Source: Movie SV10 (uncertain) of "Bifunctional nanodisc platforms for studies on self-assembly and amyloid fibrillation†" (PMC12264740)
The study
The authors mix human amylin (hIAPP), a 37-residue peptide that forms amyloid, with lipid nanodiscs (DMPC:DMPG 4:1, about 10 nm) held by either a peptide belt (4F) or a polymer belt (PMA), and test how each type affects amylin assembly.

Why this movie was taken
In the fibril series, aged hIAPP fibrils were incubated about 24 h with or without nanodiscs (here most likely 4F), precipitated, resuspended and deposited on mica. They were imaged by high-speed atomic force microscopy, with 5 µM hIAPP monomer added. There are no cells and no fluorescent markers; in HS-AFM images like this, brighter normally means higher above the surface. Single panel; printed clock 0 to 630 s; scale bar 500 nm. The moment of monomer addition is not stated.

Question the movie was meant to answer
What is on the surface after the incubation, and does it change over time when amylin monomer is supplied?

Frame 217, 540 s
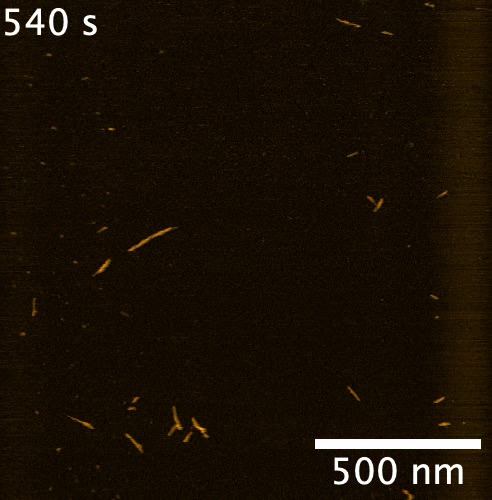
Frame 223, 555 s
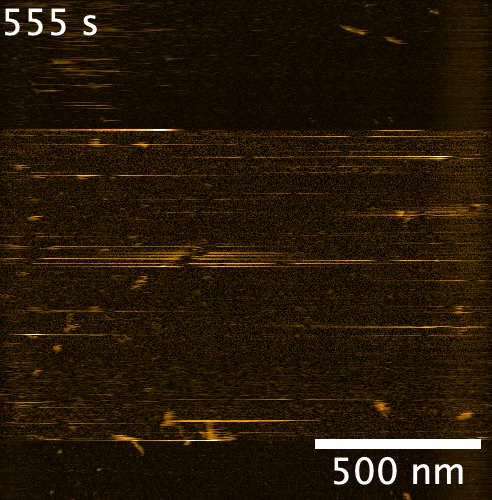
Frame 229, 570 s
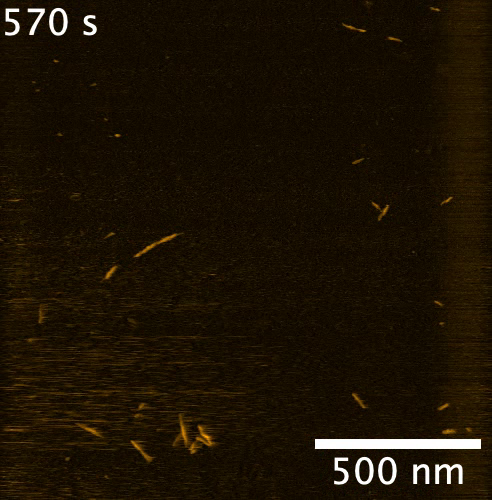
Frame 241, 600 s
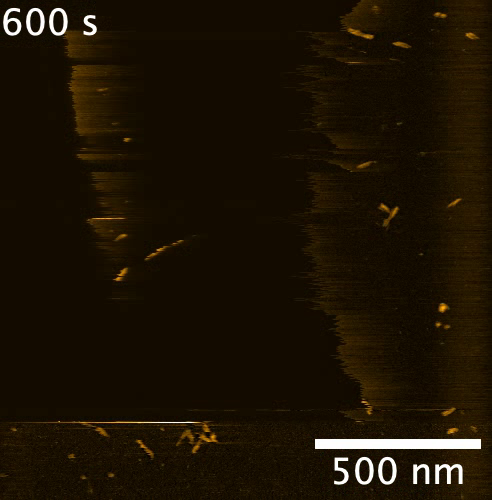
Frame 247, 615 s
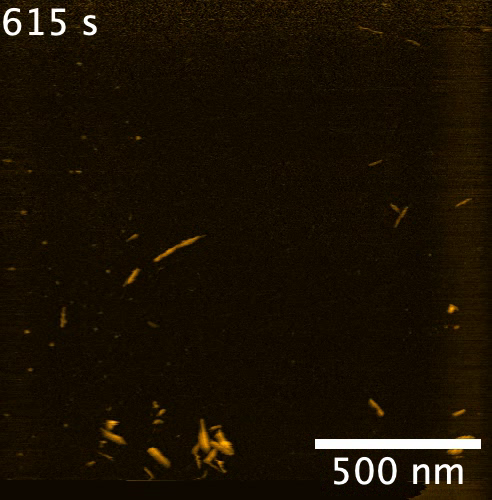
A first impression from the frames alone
A V becomes a Y by growth at one end only. Frames: the stem below the junction goes from about 15 nm at 540 s to 45-50 nm at 615 s and is still long at 630 s. The side arm and the stretch above the junction change little. The junction is an internal landmark, so blur or drift cannot shift growth to one side of it. Knowledge: cross-β fibrils are polar, so their two ends can elongate at different rates. Inference: amylin monomer docks on one open end at about 0.4 nm/s while the other ends are slow, blocked or held by the junction. This is the best evidence here that nanodisc-exposed material still has active ends.

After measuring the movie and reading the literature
An amylin fibril grows at one end only
A short amylin fibril that appeared on the surface midway through the movie lengthened by about 20-25 nanometres at one tip over about two minutes while its other tip stayed put, as amylin fibrils are already known to do.

Untested first: there are no raw trace and retrace heights, no monomer-free control and no faster sampling, so the added unit and the cause of the asymmetry are inferred.

The movie appears to be SV10: its 615 s image matches Fig. 2g. Aged amylin fibrils were treated with 4F nanodiscs, then monomer was supplied. (The graphical abstract draws this image on the polymer side; text, Fig. 2g and S4 say 4F.) Each scan is held for six video frames, so the finding rests on about seven scans.

The V-to-Y change is real. The stem grows from about 22 nm at 540 s to 43-47 nm at 615-630 s, while the piece above the contact point stays 25-27 nm until 615 s and the side arm gains only a few nanometres. Without using the junction, the upper end stays within about 2 nm from 510 to 615 s while the lower end advances 23 nm; a second landmark agrees. The rate is about 0.28-0.34 nm/s. Three other isolated fibrils that gained at least 15 nm also grew mainly at one end, giving 4 of 4, with growing ends pointing in different directions. That argues against scan direction and ghosting. The set is small and was picked afterwards.

Results against: the 600 s scan is ghosted; at 630 s the upper end reads 6-7 nm further out by two of three references; the long-fibril control reads 8 nm longer at 615 s by a simple outline.

The biology is only partly as the reader put it. One-ended elongation fits a polar cross-beta fibril. But the rod first appears at about 300 s where no rod was seen before, and the authors call these late fibres de novo. So the movie does not show that nanodisc-exposed material keeps active ends. A landed treated fragment is not excluded. The V is two fibrils in contact, since the arm arrives between 465 and 495 s, and the static upper end is free, so the junction does not hold it. The rod had apparently grown at the same end before the arm came, which speaks against contact as the trigger.

The main rival is oligomer or fragment addition at the tip, about 15%. Gradual advance argues against one fragment, but oligomers remain open.

The paper reports growth of de novo fibres but does not score ends. Polarized, stepwise amylin growth by the same technique is already described (PMC7352471). None of the 5 other movies opened could test it.

Verdict: a clean, small example of known amylin growth polarity.

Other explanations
1. Small oligomers or a short fragment adding in line at the tip: about 15%. For: a height bump near the stem's end at 585-615 s. Against: advances of about 2, 9, 5 and 8 nm between usable scans, not one jump. Not excluded without raw data.

2. Double tip or blunt tip: about 3% for the whole effect. For: 600 s is ghosted, and the long fibril reads 8 nm longer by outline at 615 s. Against: growth is already clear at 570-585 s, when that control is flat, and ends grow in different directions.

3. Drift or sliding: about 1%. The upper end stays fixed to two landmarks.

4. Two stacked filaments with only the lower one extending: compatible with polar elongation and would explain the lower stem (about 74 against 123 grey levels at 570 s). Untested without calibrated height.

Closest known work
PMC7352471 (passages opened): a review by overlapping authors, describing Kakinen et al. (its ref. 108, not opened). HS-AFM kymographs showed amylin growth in a 'stepwise and polarized manner at the fast and slow ends', as for Abeta42. Same: protein, method, one-ended behaviour. Left as new: only that fibrils appearing after 4F-nanodisc material was on the surface do the same, in 4 fibrils of one movie.

PMC8187732 (abstract only): Abeta elongates in a polarized way and PrP binds the fast end.
PMC12912973 (abstract only): RolA rodlets elongate at both ends, a contrast.
PMC12264740 (source, opened): de novo growth reported, ends not scored.

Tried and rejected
600 s as growth evidence: the stem end is ghosted. Automatic lengths at 630 s: background breaks the segmentation. 50% threshold on the whole rod: unstable because the stem is lower. PMA movie ends: too clumped and smeared. Other bottom-cluster fibrils: lengths swing with tip state (for example 47, 50, 52, 66, 54, 56, 50, 67 nm), so not scored. The long fibril's gain from 152 to about 170 nm at 330-360 s was not scored by end, because it was itself the reference. Rod surviving in place from the start: no object seen there from about 150 to 285 s, though scans at 195-270 s are noisy.

